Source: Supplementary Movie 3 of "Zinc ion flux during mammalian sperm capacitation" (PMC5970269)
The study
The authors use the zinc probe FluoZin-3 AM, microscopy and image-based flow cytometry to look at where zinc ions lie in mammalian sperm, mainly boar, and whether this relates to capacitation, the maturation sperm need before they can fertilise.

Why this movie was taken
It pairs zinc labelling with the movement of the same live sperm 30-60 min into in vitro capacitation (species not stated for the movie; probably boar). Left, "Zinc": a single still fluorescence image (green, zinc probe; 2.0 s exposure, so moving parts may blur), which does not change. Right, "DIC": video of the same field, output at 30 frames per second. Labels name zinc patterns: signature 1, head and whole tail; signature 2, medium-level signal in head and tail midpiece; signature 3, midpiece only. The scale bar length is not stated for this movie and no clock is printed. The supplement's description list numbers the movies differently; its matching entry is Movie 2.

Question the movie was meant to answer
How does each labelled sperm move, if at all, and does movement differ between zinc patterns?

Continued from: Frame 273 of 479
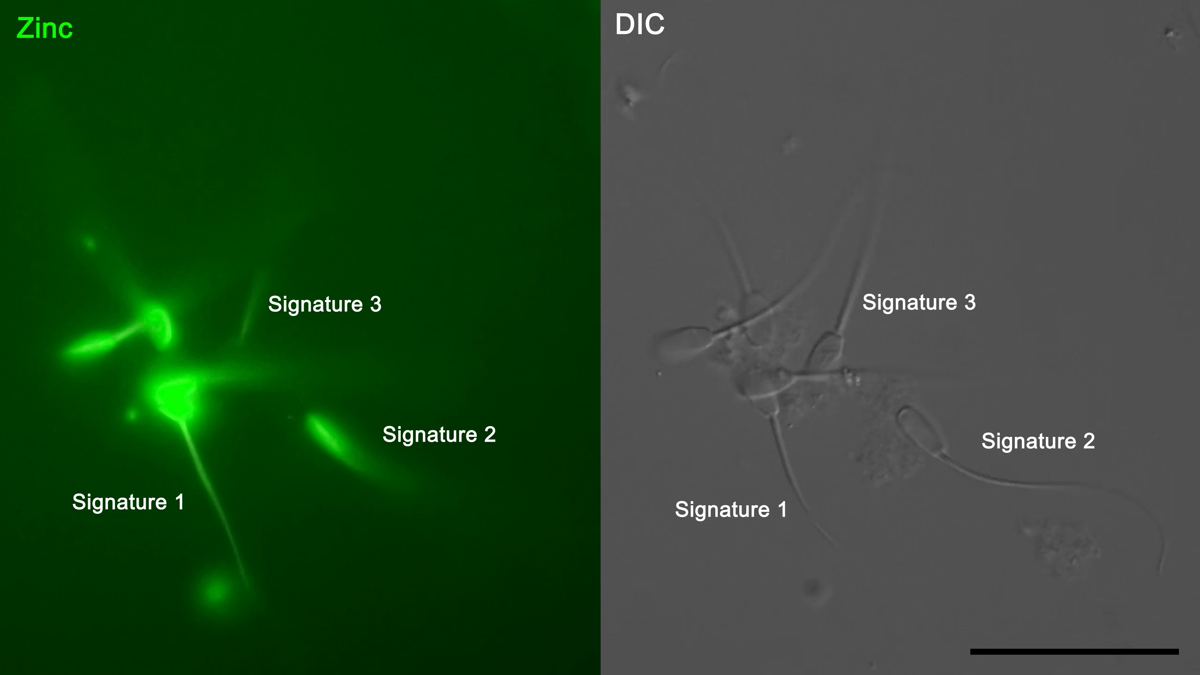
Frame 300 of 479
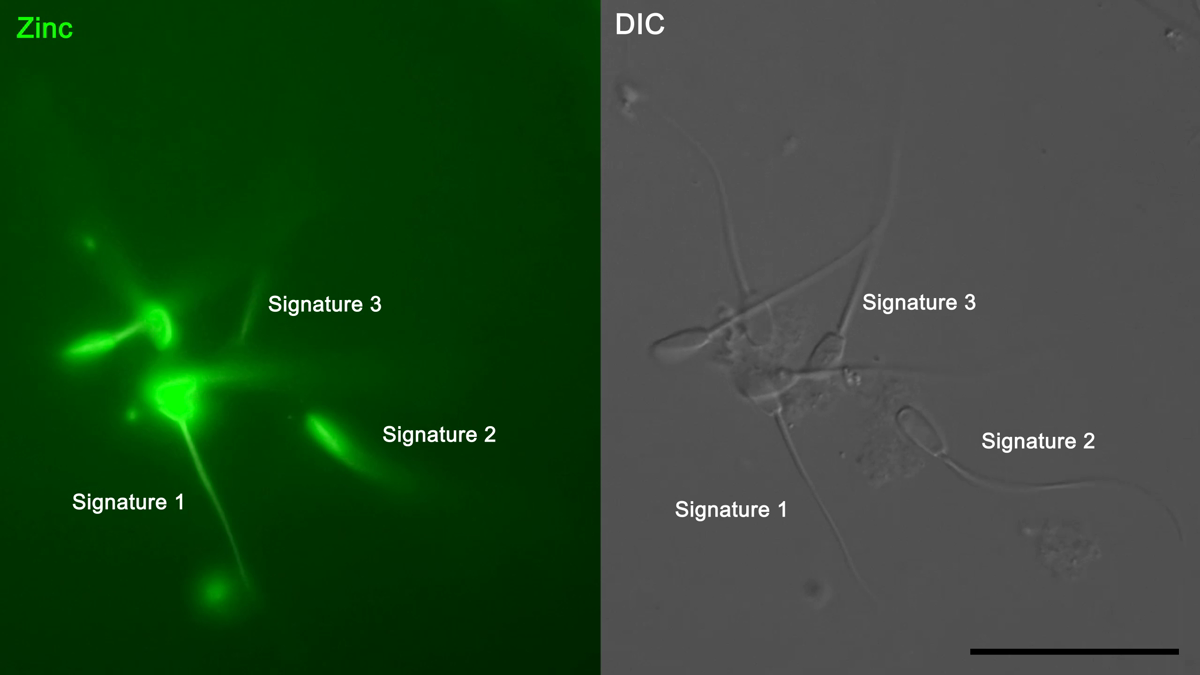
Dynein keeps the tethered flagella bending, and signature 1 goes on bowing. Its bowed tail is straighter at frame 277, but it bows again at 275-276, 279 and 285-289 before lying straight at the end. It is straight at 282, when the opposite sperm's midpiece lifts across signature 3's head, and bowed at 279, when that midpiece is flat. The neighbour's stroke therefore need not bend it, which favours weak, intermittent beating, although elastic recoil could help it straighten each time.

Signature 2's head narrows and swings into line with the midpiece at 282 and 287, and is broad at 291, when the tail drops more steeply from the neck. Bending near the neck therefore seems to pivot and roll the cell.

The left-hand head goes from broad to sharply edge-on as its tail curls across signature 3 at 282, and later broadens again. The upward-pointing tail passes through S-shaped and hooked poses, as travelling bends would give. Signature 3's midpiece does not visibly move. No visitor appears, as the replay predicts.

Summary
Dynein slides the microtubules of each sperm flagellum to make bending waves. Most of these cells are held at their heads, so their beat sweeps tails and rolls heads instead of carrying them forward. The DIC clip repeats exactly every 60 frames (2 s at 30 fps) through the whole file, so the evidence is 60 unique frames. The free swimmer covers about 2.6 head lengths, some 23 µm if it is a boar sperm, in one frame (8 to 9). That is several times faster than boar sperm usually swim, so playback is probably faster than life and beat rates cannot be given.

Within each pass, one free swimmer reaches the cluster head first (frames 8-10), rolls at the left-hand sperm's neck, turns with a deep bend and leaves by frame 16. Signature 2 beats in place throughout, bending both ways. Three unlabelled cells also beat. Signature 1 is near straight in most frames but bows clearly in about a quarter of them (12, 15, 17, 21, 25, 33, 35, 39 and 45-48 are examples), probably by weak beating. Signature 3's head and midpiece keep their place apart from a small push at frames 13-14, as the swimmer leaves. No lasting change of state is seen, and the single zinc still cannot show zinc flux.

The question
Partly answered. The labelled sperm do move differently. Signature 2 beats vigorously while tethered (down at frame 15, up at 16, down at 17, up at 18). Signature 1 bends less and intermittently (bowed at 21 and 33, straight at 26 and 60); the supplement's matching description calls its motility normal, which these modest bends allow but do not prove. Signature 3 shows no movement of its own; its distal tail stays nearly straight where a neighbour's tail does not cross it. None swims away. Another movie of the paper, in a different field, likewise shows a signature 2 tail beating beside a signature 3 tail that holds still.

The movie cannot show that zinc causes these differences: it has one cell per pattern, 60 unique frames, tethered heads and no viability marker. Nor can it establish hyperactivation, because head anchoring prevents track analysis and the frames are too sparse to follow the beat.

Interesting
1. Head zinc and beating look separable. The left-hand sperm, apparently bright in head and proximal tail, beats strongly, whereas signature 3, with a nearly dark head, is still. In bull sperm, the change from signature 2 to 3 goes with propidium iodide entering the head (PMC7139966), so signature 3's stillness may reflect a failing membrane rather than zinc loss itself. Confidence is low. Test with simultaneous zinc and motility imaging plus a viability dye in many cells, adding a zinc chelator.

2. Tethered heads roll in step with bending of the near tail. Signature 2's head is narrow when its midpiece lies in line (29) and broad when the tail drops from the neck (33); the left-hand head is edge-on when its tail lifts and curls (19) and broad when it bows (17, 20). An out-of-plane beat twisting the cell about its attachment could do this, perhaps helping sperm work free of oviduct cells; in free mouse sperm, rolling is timed by the beat (PMC4354980). I am fairly sure of the coupling, less of its cause or use. Test with fast three-dimensional flagellar tracking.

3. The free swimmer turns and escapes at the cluster (frames 10-16) while others stay held. Its surface may be less adhesive, or it may have passed just above; the push on signature 3 suggests it came close. Confidence is low, since this is one event. Test with focal stacks and agglutination assays across capacitation, sorting cells by zinc pattern.

